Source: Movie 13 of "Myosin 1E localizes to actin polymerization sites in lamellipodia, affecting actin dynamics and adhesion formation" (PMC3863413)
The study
The authors express tagged full-length or truncated Myosin 1E, a long-tailed, membrane-binding, actin-based motor, in cultured cells spreading on fibronectin-coated surfaces. They examine where it goes and what it does to lamellipodia and cell-matrix adhesions. Most experiments use RPTPα+/+ mouse embryonic fibroblasts; the line is not restated for this movie.

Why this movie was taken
It compares two Myosin 1E deletion constructs, each co-expressed with RFP-paxillin (red), a marker of cell-matrix adhesions. Panel A (left): EGFP-Myosin 1EΔSH3 (also called ΔTH3), which keeps the motor head but lacks the C-terminal SH3 domain. Panel B (right): EGFP-(TH1+2+3), the full tail without the motor head. The small green inset at the upper left of each panel shows the EGFP construct. There is no control cell in this movie. Spinning disk confocal, 60× lens, stated interval 2 s; the printed clock runs from 0 to 1396 sec. Scale bar 5 µm.

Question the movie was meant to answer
How do paxillin-marked adhesions behave over time, in position, shape and persistence, in cells expressing each construct?

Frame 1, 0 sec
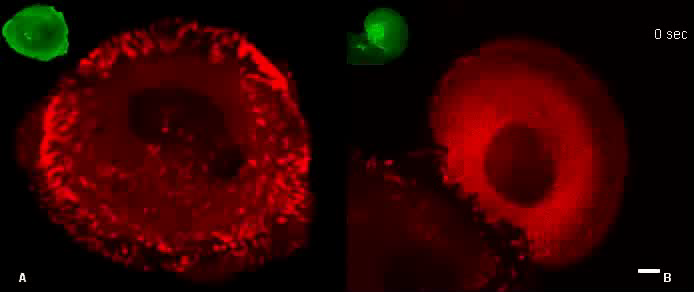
These fibroblasts attach to fibronectin through integrins and spread by pushing out actin-driven lamellipodia. Paxillin joins small new adhesions near the leading edge; under actomyosin tension, some enlarge and elongate while others disassemble. In Myosin 1E, the motor head binds actin, TH1 binds membrane lipids, TH2 is proline-rich and the SH3 domain binds partner proteins. The two constructs therefore ask whether a motor without its SH3 domain, or a tail without a motor, alters how adhesions form, move and persist.

The ΔSH3 cell is already well spread and roughly round. Paxillin is packed into a peripheral belt of short, often elongated adhesions, partly merged on one flank, with smaller puncta beneath the cell body. Faint lobes beyond the belt are probably thin lamellipodia that have advanced past the established adhesions.

In the tail-expressing cell, paxillin is mostly diffuse in the cytoplasm around a dark nucleus, and its broad, dim free margin shows no clear adhesions. Its concave side abuts a neighbour, where discrete paxillin spots line the contact, though I can't assign all of them to one cell. Weak adhesion assembly could explain the diffuse signal, but so could earlier spreading, high RFP-paxillin expression or a focal plane above the substrate.

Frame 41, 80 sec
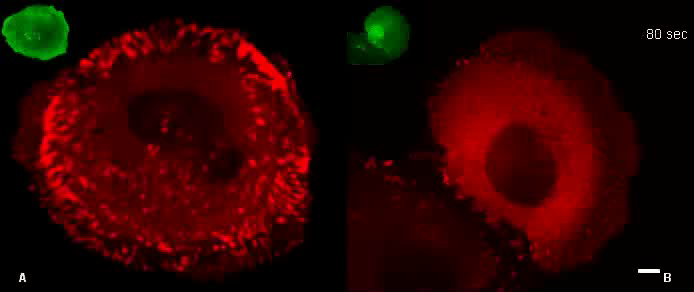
The tail-expressing cell is still spreading. Its free margin advances by roughly 2 µm in 80 s and changes from a smooth arc to shallow lobes, while its concave side stays against the neighbour. Actin polymerisation probably drives this protrusion, so this cell can extend a lamellipodium while carrying the motorless tail, though its endogenous Myosin 1E may still contribute. A few small paxillin puncta now show at the shoulder of the free margin nearest the contact, probably nascent adhesions left behind the advancing edge. This favours an earlier stage of spreading as part of the reason its paxillin looked so diffuse. The cytoplasmic paxillin signal also dims, which could reflect cell thinning or bleaching and needn't mean recruitment into adhesions.

In the ΔSH3 cell, the paxillin belt, including the merged adhesions on one flank, holds its position while the margin is active beyond it. The lobe on the flank opposite the merged adhesions pushes out by up to 3–4 µm on one side, and a thin lobe beside the merged adhesions has begun to advance by just under 1 µm. A third faint sheet, between those two flanks, starts to withdraw. Protrusion and retraction therefore run side by side in one cell without moving the larger adhesions; individual small puncta are too crowded to follow.

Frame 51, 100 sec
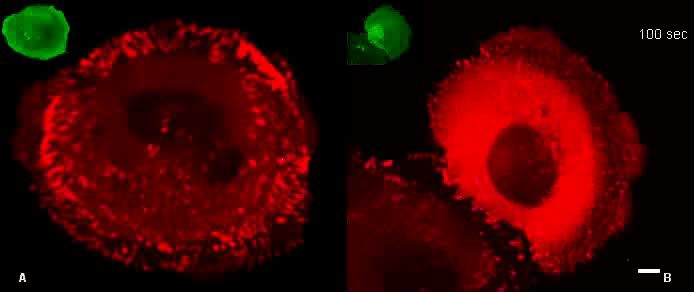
The tail-expressing cell keeps its free margin extended and lobed, with at most a slight further advance in 20 s. Fine paxillin puncta now show along much of the thin lamella between the thick cell body and the edge. They are probably small nascent adhesions, so the motorless tail doesn't prevent paxillin from clustering there. I can't say they all assembled just now, because signal jumps within 4 s across the cytoplasm, nucleus and neighbouring cell, then fluctuates. Such a shared, abrupt change points to illumination, focus or display scaling rather than paxillin synthesis or recruitment, and may simply reveal existing puncta.

In the ΔSH3 cell, the two active lobes keep protruding, by roughly 1 µm each in these 20 s, one on the flank opposite the merged adhesions and one beside them. That is a few micrometres per minute, a normal pace for actin-driven lamellipodia. The sheet between them keeps shrinking. The paxillin belt and merged adhesions stay in place behind all three edges and have now persisted for at least 100 s, consistent with stable anchorage to fibronectin.

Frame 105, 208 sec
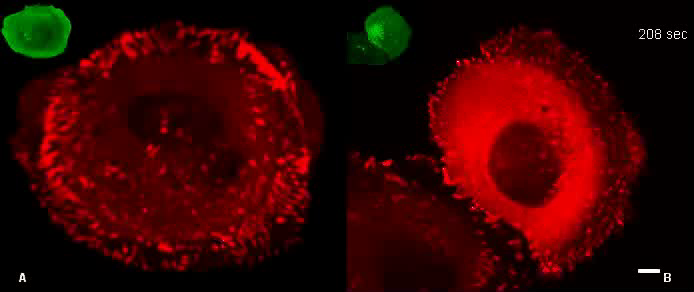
The tail-expressing cell is now consolidating its attachments more than spreading: its free margin gains little ground in 108 s while paxillin concentrates into sharper puncta. These sharpen progressively across the thin lamella, along the shoulder and at the corner where the free margin meets the contact. Integrin-based adhesions are probably gathering paxillin there as protrusion slows. The cytoplasmic signal dims over the same period, which improves contrast and may exaggerate the gain, but the brighter spots at the edge suggest real recruitment. Most remain small, so assembly is clearer than elongation. A few faint puncta overlapping the nuclear margin may be adhesions beneath the cell.

The ΔSH3 cell keeps its merged flank adhesions and most of its paxillin belt in place for over 200 s while its edge is redistributed around them. The thin lobe beside the merged adhesions advances by about 2–2.5 µm, and the lobe on the opposite flank stays extended after peaking near 150 s. The faint sheet between the two flanks draws back by about 2 µm and is now largely gone. Actin polymerisation probably outpaces retrograde flow and contraction at one edge and loses to them at another, but none of these edges drags the belt with it. Without a control cell, I can't attribute this stability to losing SH3.

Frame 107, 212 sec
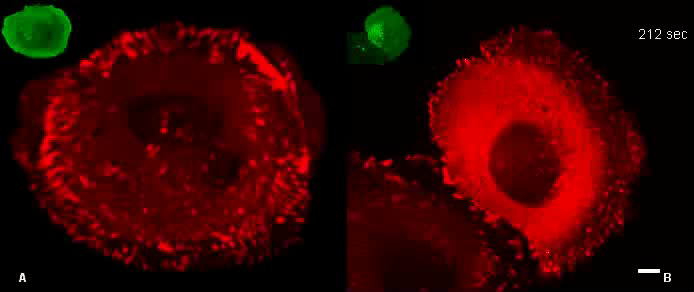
Neither cell visibly changes its spreading or its adhesions over these 4 s. In other fibroblasts, adhesions take tens of seconds to minutes to assemble or disassemble, even though individual paxillin molecules exchange faster, so a stable pattern is expected here.

The tail-expressing cell keeps the same free margin, and paxillin puncta remain along its edge, shoulder and contact corner, so the clustering noted at 208 s is not just a single-frame fluctuation. Some puncta across the lamella and over the nuclear margin look softer, but the image turns blockier at the same moment, so I wouldn't read this as paxillin leaving adhesions. The spots over the nucleus are now fainter and less distinct, so whether they are adhesions beneath the cell remains uncertain.

The ΔSH3 cell holds its paxillin belt and merged flank adhesions in place, with no measurable lobe advance.

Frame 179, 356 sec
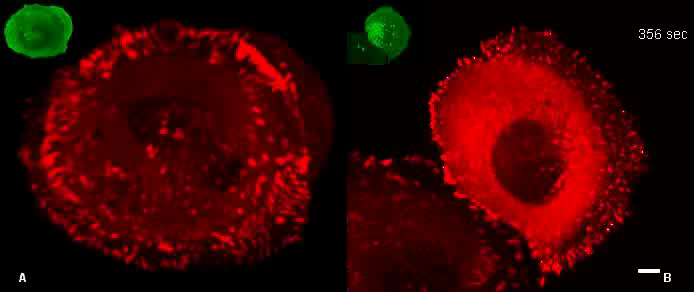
The ΔSH3 cell is now protruding on one flank and losing ground on the other. The thin lobe beside the merged adhesions advances by about 2–3 µm, probably driven by actin polymerisation. The lobe on the opposite flank holds at first, begins to shrink by about 250–270 s and then collapses by up to 4 µm, mostly in the last 100 s. There, the smooth sheet gives way to a few small, faint paxillin puncta near its former edge, probably adhesions or retraction-fibre tips left attached. The paxillin belt behind both lobes stays in place, so local gain or loss of lamellipodium hasn't destabilised it. This may be early asymmetry or ordinary edge fluctuation.

The tail-expressing cell's free margin hardly moves, but paxillin puncta become more distinct across its lamella, consistent with continuing adhesion assembly. Most remain short. At the contact corner, a new paxillin spot appears about 2 µm beyond the previous edge, faintly by 270 s and clearly by 356 s, so a small protrusion has probably gained a foothold there. Spots over the nuclear margin are clearer again, which makes adhesions beneath the cell more plausible, though their late sharpening may be partly image-related.

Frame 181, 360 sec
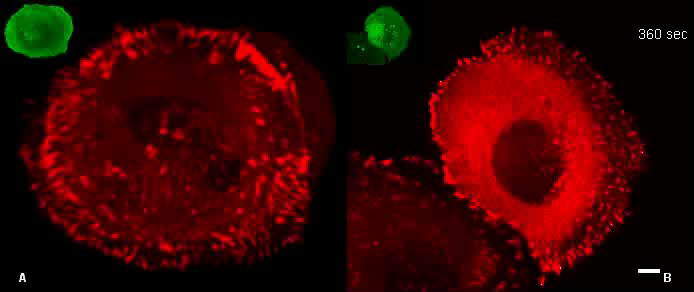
Neither cell visibly changes its spreading or its adhesions in these 4 s, as expected if adhesions turn over across tens of seconds or longer.

In the tail-expressing cell, paxillin puncta stay along the free margin, contact edge and corner. Those over the nuclear margin soften just as the image turns blockier, as they did at 212 sec, so this fading is unlikely to be paxillin leaving adhesions. Faint spots do remain on the same side of the nucleus, which modestly supports real adhesions beneath the cell. The repeated loss of detail also means that some of the gradual sharpening I read as adhesion assembly by 208 and 356 sec may be recovering image quality. The brighter, discrete edge puncta, which are still visible now, remain the firmer evidence for assembly.

The ΔSH3 cell keeps its paxillin belt and merged flank adhesions in place, with the thin lobe still extended beyond them, so the advance reported by 356 sec hasn't reversed.

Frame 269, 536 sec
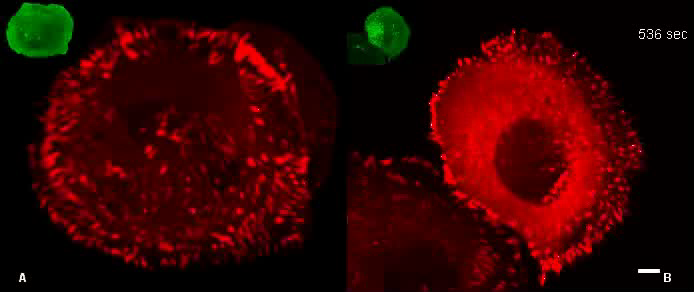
The tail-expressing cell is now remodelling its attachments more than spreading. Its free margin draws back slightly, by up to about 1 µm, while paxillin gathers into a clearer row of short, partly elongated structures over the nuclear margin facing the lamella. This row strengthens early, by about 390 s, and then persists, so adhesions beneath the cell, rather than transient image sharpening, are now the likelier reading. Small lamellar adhesions also enlarge modestly. Cytoplasmic signal dims and improves contrast, so part of the gain may be better visibility. The isolated spot beyond the contact corner becomes joined to the corner adhesions.

In the ΔSH3 cell, the thin lobe beside the merged adhesions gains a further 1–2 µm in places. A second lobe starts on the far side of the merged adhesions, beyond a part of the belt whose paxillin is fading, and reaches about 2 µm. On the opposite flank, the edge and its faint puncta move inward by 2–3 µm until little lies outside the belt; actomyosin pulling or retrograde flow could slide them, but outer puncta disassembling would look similar. Paxillin adhesions beneath the body cover about 30% more area, in the same places and without a rise in surrounding cytoplasm, so they are probably assembling and enlarging.

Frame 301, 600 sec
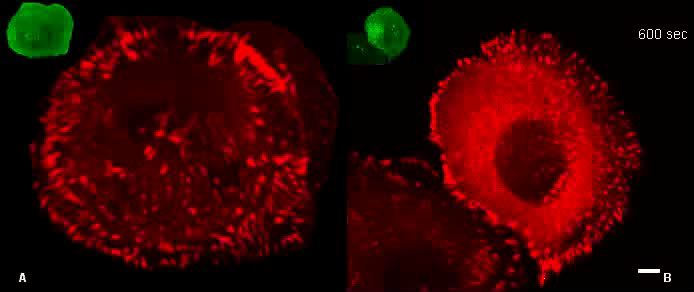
Both cells mostly hold their attachments over these 64 s, but the ΔSH3 cell is still slowly remodelling. Its second lobe, beyond the fading part of the belt, creeps outward by about 0.5 µm, and the thin lobe beside the merged adhesions gains a similar amount before slowing, probably by continued actin polymerisation. On the opposite flank, the edge stops withdrawing. Paxillin adhesions beneath the body continue to enlarge slightly, extending the trend I described by 536 sec, while the merged flank adhesions, now followed for 600 s, and most of the belt stay put.

In the tail-expressing cell, the free margin stays within its earlier outline, and paxillin puncta persist along it and along the contact edge and corner. The short row over the nuclear margin also keeps its position and orientation throughout, softening only as the image turns blockier at the end. That persistence further supports adhesions beneath the cell, probably still bound to fibronectin through integrins. Their paxillin molecules may exchange while the structures endure, but this movie can't show that.

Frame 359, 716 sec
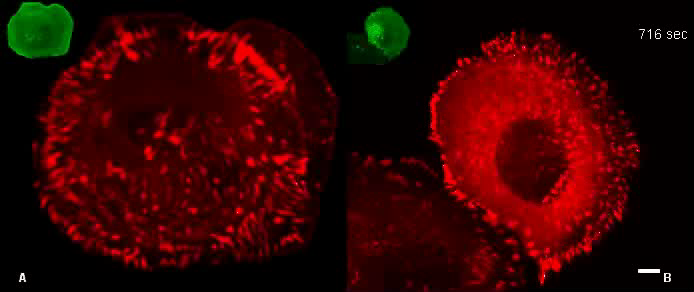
The ΔSH3 cell is extending one lobe while strengthening attachments beneath its body. The second lobe advances by about 1 µm past the weakened part of the belt, whereas the thin lobe beside the merged adhesions has stalled at its full extension. Paxillin spots appear along that stalled edge from about 680 s, probably nascent adhesions; in other spreading fibroblasts, new paxillin sites form outside the existing peripheral adhesions, within the lamellipodium (PMC2535565). Adhesions under the body cover roughly 10% more area than at 600 s, and a new isolated spot begins to form inward of the belt on the flank farthest from the thin lobe. Beside the merged adhesions, neighbouring belt adhesions look more distinctly elongated, possibly growing under actomyosin tension. The merged adhesions themselves stay in place.

The tail-expressing cell mainly maintains its attachments, with little net spreading. Short adhesions along its margin next to the contact corner draw into a more continuous band. The paxillin row over the nuclear margin holds its position and orientation. Cytoplasmic signal dims gradually, so bleaching or thinning could be exposing existing puncta between nucleus and lamella as easily as new recruitment.

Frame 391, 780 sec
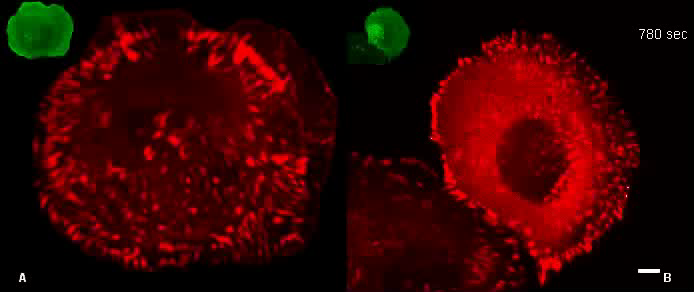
The ΔSH3 cell shifts its protrusion from one lobe to another over these 64 s. The second lobe, beyond the weakened part of the belt, advances by another 0.5–1 µm, while the thin lobe beside the merged adhesions begins to draw back, by about 0.5 µm along the stretch nearest them. Paxillin spots farther along that thin edge persist, so it is still attached there. A faint sheet also starts to emerge on the margin opposite the second lobe. The isolated spot inward of the belt on the far flank gains paxillin, and the adhesions beneath the body are slightly larger, so assembly continues away from the moving edges. The merged adhesions, now followed for 780 s, keep their place and length but are a little narrower; whether they are losing paxillin isn't yet clear.

The tail-expressing cell keeps its free margin, its contact-edge and corner adhesions, and the short paxillin row over the nuclear margin. Its finer puncta soften only as the image turns blockier at the end, so this isn't evidence of disassembly.

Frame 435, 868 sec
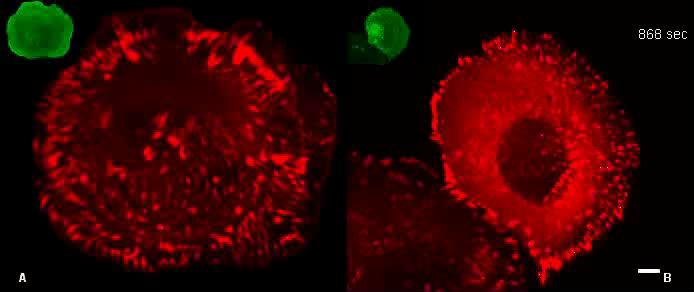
The ΔSH3 cell is retracting the part of its thin lobe nearest the merged adhesions. That stretch of edge fades and draws back, by up to about 4 µm at one point, and the EGFP-ΔSH3 image of the same cell shows its outline withdrawing there too. The loss is therefore real, even though compression gives it a straight, blocky border in the paxillin image. Farther along, where paxillin spots mark the edge, the lobe remains extended and those spots brighten. Adhesion there may be resisting the pull, while contraction or slower actin assembly removes the less anchored part, though the movie shows neither force nor actin. The second lobe still creeps outward. The merged adhesions stay in place and narrow slightly, and the isolated spot inward of the belt on the far flank keeps growing.

The tail-expressing cell holds its attachments, with no resolved net spreading. Its row over the nuclear margin and its contact-edge and corner adhesions persist. Fine puncta between the nucleus and free margin stand out better as cytoplasmic signal falls slightly; bleaching or thinning could reveal them without new paxillin recruitment. The motorless tail remains compatible with long-lived adhesions here, though endogenous Myosin 1E may contribute.

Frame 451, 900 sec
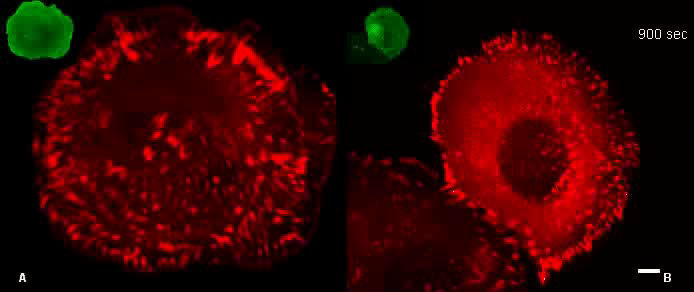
The ΔSH3 cell keeps retracting the thin lobe beside its merged adhesions while strengthening the attachments that remain on it. The edge nearest the merged adhesions pulls back by another 2–3 µm, leaving only a remnant of the sheet there. The EGFP-ΔSH3 outline draws in at the same place. Two or three paxillin spots on the still-extended part of the edge become brighter early in these 32 s and stay brighter, even as the rest of the image softens. Paxillin recruitment under rising tension would fit, since adhesions often enlarge when pulled, but the gain is modest and a focus shift could also contribute. Elsewhere the second lobe and the margin opposite it creep outward, so retraction is local. The merged adhesions and the belt don't visibly slide.

The tail-expressing cell shows no net spreading and keeps its edge and contact-corner adhesions, along with the row over the nuclear margin. Its finer puncta soften only as the image turns blockier at the end, so they give no evidence of turnover.

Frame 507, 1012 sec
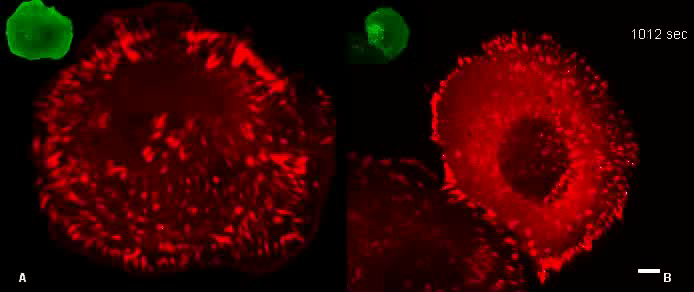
The ΔSH3 cell is withdrawing most of what remained of its thin lobe. Next to the merged adhesions the edge has come back to the belt, and farther along it retreats by several micrometres in places. The paxillin spots on this edge dim somewhat after about 960 s and move inward by roughly 1.5 µm as the margin retreats, so they are probably being pulled or carried inward rather than simply vanishing; replacement of outer spots by inner ones would look similar. Almost everywhere else the cell gains ground: the second lobe advances by about 1 µm, and a thin sheet spreads along the margin opposite it. The cell thus redistributes its protrusions rather than contracting overall. The merged adhesions, now followed for over 1000 s, hold their place but are slimmer than at 780 s. The isolated spot on the far flank is now a distinct adhesion.

The tail-expressing cell keeps its free margin, contact-corner adhesions and the row over the nuclear margin. Its fine puncta stand out more as cytoplasmic signal falls, which needn't mean new recruitment.

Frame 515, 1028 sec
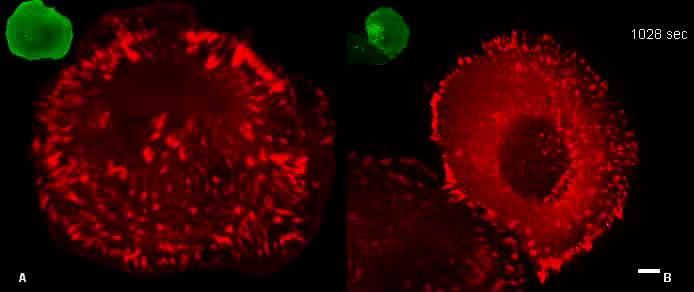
Neither cell visibly changes its larger adhesions over these 16 s, so both are still maintaining their attachments.

In the tail-expressing cell, paxillin adhesions along the free margin, contact edge and corner keep their positions, as do the row and a few discrete spots over the nucleus. The cytoplasmic signal first holds or rises slightly, then falls within about 8 s, and the neighbour dims too. Adhesions show no matching gain, so paxillin moving from the cytoplasm into them is unlikely. A shared change in illumination, focus or display fits better. The spots over the nucleus stay put as the surrounding signal changes, which again favours adhesions beneath the cell.

The ΔSH3 cell holds its merged flank adhesions, belt and larger spots beneath the body. The remainder of its thin lobe continues to recede, by less than 1 µm, with paxillin spots still marking the edge; so short an interval adds little beyond showing that the withdrawal seen by 1012 sec hasn't reversed.

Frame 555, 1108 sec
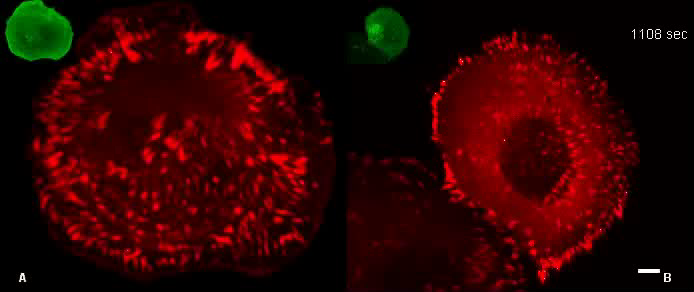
The ΔSH3 cell is shrinking the last of its thin lobe while spreading elsewhere and enlarging adhesions beneath its body. The lobe's edge retreats by a further 1 µm or so, and its paxillin spots shift inward with it. On the margin opposite the second lobe, a smooth, thin sheet advances by about 1 µm beyond the belt, without clear adhesions of its own yet. Adhesions under the body cover more area and look longer than at 1028 s, and the isolated spot on the far flank brightens markedly. Steady actomyosin tension could drive such growth, though the movie measures no force. The merged adhesions, now followed for over 1100 s, stay in place.

In the tail-expressing cell, the paxillin row over the nuclear margin keeps its position and orientation. The fainter spots over the nucleus blur and then return in the same places, which fits enduring adhesions seen through fluctuating image quality better than rapid disassembly and reassembly. Cytoplasmic signal falls, and the neighbour dims too. Adhesions at the free margin and contact corner show no matching gain, so bleaching or a shared imaging change is likelier than transfer of paxillin into them.

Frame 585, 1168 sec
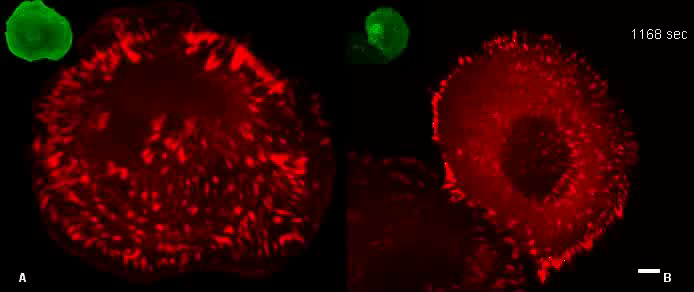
The ΔSH3 cell continues to exchange one protrusion for another. The thin lobe beside the merged adhesions keeps drawing in, and the paxillin spots on its edge move inward by about 1 µm and lose roughly a third of their brightness, most of it by about 1136 sec. Partial disassembly during retraction would fit, although image refreshing may account for some of the step. On the margin opposite the second lobe, the thin sheet advances by nearly 1 µm in 60 s, so the cell isn't contracting overall. The merged adhesions, the belt and the elongated spots beneath the body keep their places, and the isolated spot on the far flank holds its brightness. The larger adhesions thus act as fixed anchors inside an edge that is still changing shape.

The tail-expressing cell keeps its contact-edge and corner adhesions and the row over the nuclear margin. Several discrete spots over the nucleus also hold their positions despite some softening, which continues to favour adhesions beneath the cell. Its cytoplasmic signal falls only slightly, so there is no sign of large-scale paxillin redistribution.

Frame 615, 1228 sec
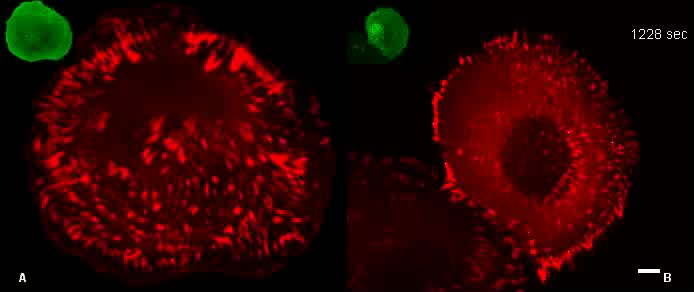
The ΔSH3 cell now withdraws at two edges and spreads at a third. The thin lobe beside the merged adhesions retreats slightly further. The second lobe, which had reached its full extent, also starts to draw back on the side nearest the merged adhesions. Along the opposite margin, the smooth sheet gains another 0.5–1 µm. Thin lamellipodia probably come and go here as actin assembly and contraction shift in balance around the cell, whereas the belt and the elongated cluster beneath the body hold their positions. The isolated spot on the far flank also keeps its brightness, so adhesions formed during the movie can become long-lived. The merged adhesions, now followed for over 1200 s, dim and thin somewhat; bleaching may contribute, because the surrounding signal falls as well.

In the tail-expressing cell, the contact-edge and corner adhesions persist, as does the row over the nuclear margin. Spots over the nucleus soften within the first 8 s and end fainter. That onset is quick for adhesion disassembly and resembles earlier losses of image detail, so I wouldn't call it turnover.

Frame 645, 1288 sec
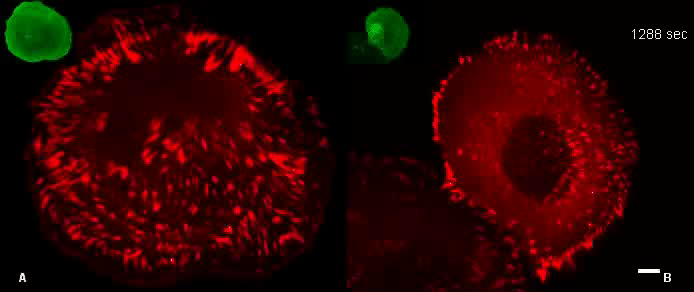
The ΔSH3 cell is still spreading along the margin opposite its second lobe, where the thin sheet advances by about 1 µm and widens sideways, while the second lobe draws back a little more. Inside these moving edges, the belt and the elongated cluster beneath the body keep their positions and orientations, and the isolated spot on the far flank stays bright. The merged flank adhesions no longer read as one continuous streak: a thin, dim stretch separates two brighter parts. Partial disassembly would produce this, though overall dimming lowers the link's visibility too. Near the former thin lobe, a wedge of belt adhesions resolves into finer parallel streaks after about 1250 s. Tension-driven elongation could do this, but the detail appears along blocky borders while the wedge stays put, so it probably reveals existing adhesions.

In the tail-expressing cell, a few spots over the nucleus become visible again, supporting my view that their earlier softening wasn't turnover. The row over the nuclear margin stands out better as cytoplasmic signal dims. Beyond the adhesions near the contact corner, a very faint sheet may be starting to protrude, but it is close to the detection limit.

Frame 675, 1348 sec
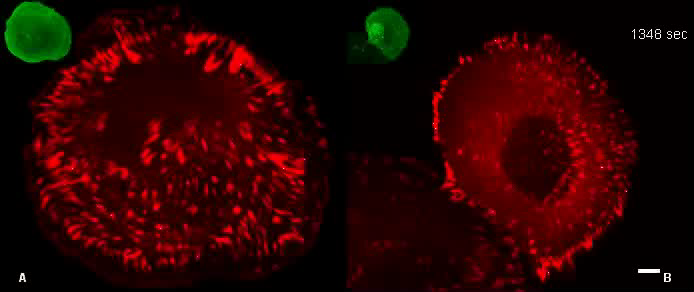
The ΔSH3 cell keeps spreading along one margin while its established adhesions hold. The thin sheet opposite the second lobe gains another 0.5–1 µm, and the second lobe and the former thin lobe change little. Paxillin spots at the edge of the former thin lobe brighten again while creeping inward, so small attachments are being maintained or rebuilt as that edge settles. The isolated spot inward of the belt on the far flank softens slightly when the image refreshes early in the interval and then stays level, so I don't read this as disassembly. The belt adhesions and the elongated cluster beneath the body don't slide. The merged adhesions have kept their site for over 1300 s but are now divided by a dim stretch.

The tail-expressing cell shows at most a faint sheet beyond the adhesions near its contact corner, with no other net spreading. It keeps its contact-edge and corner adhesions and the row over the nuclear margin. Spots over its nucleus soften and partly return in place, again favouring enduring adhesions seen through fluctuating image quality.

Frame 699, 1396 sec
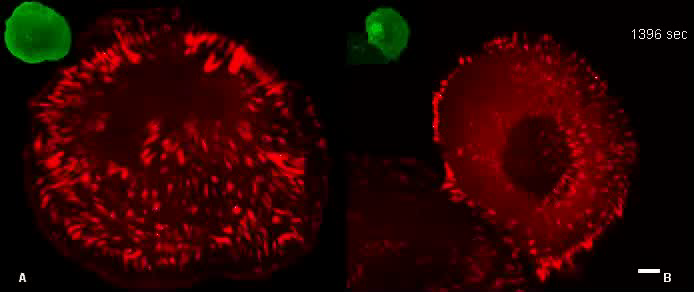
Both cells end the movie still holding most of their larger attachments. In the tail-expressing cell, the paxillin row over the nuclear margin keeps its position. From about 1372 sec it resolves into short structures around a small dark gap. Local remodelling could open such a gap, but sharper imaging of existing adhesions is as likely. Its contact-edge and corner adhesions persist, and the faint sheet beyond them near the corner becomes slightly clearer, so protrusion may be resuming locally.

The ΔSH3 cell is still spreading: the thin sheet on the margin opposite its second lobe advances by up to about 0.5 µm more. Its merged flank adhesions have kept their site for 1396 s but end thinner and divided, while the belt and the elongated cluster beneath its body stay in place. Some finer spots inward of the belt blur only as the image turns blockier at the end, so I wouldn't call this further disassembly.

Overall, long-lived adhesions are compatible with either construct. In the ΔSH3 cell, lobes came and went around largely fixed adhesions, and many of those beneath the body grew. With one cell per construct, no control and endogenous Myosin 1E possibly present, differences between the cells can't be assigned to the missing domains.

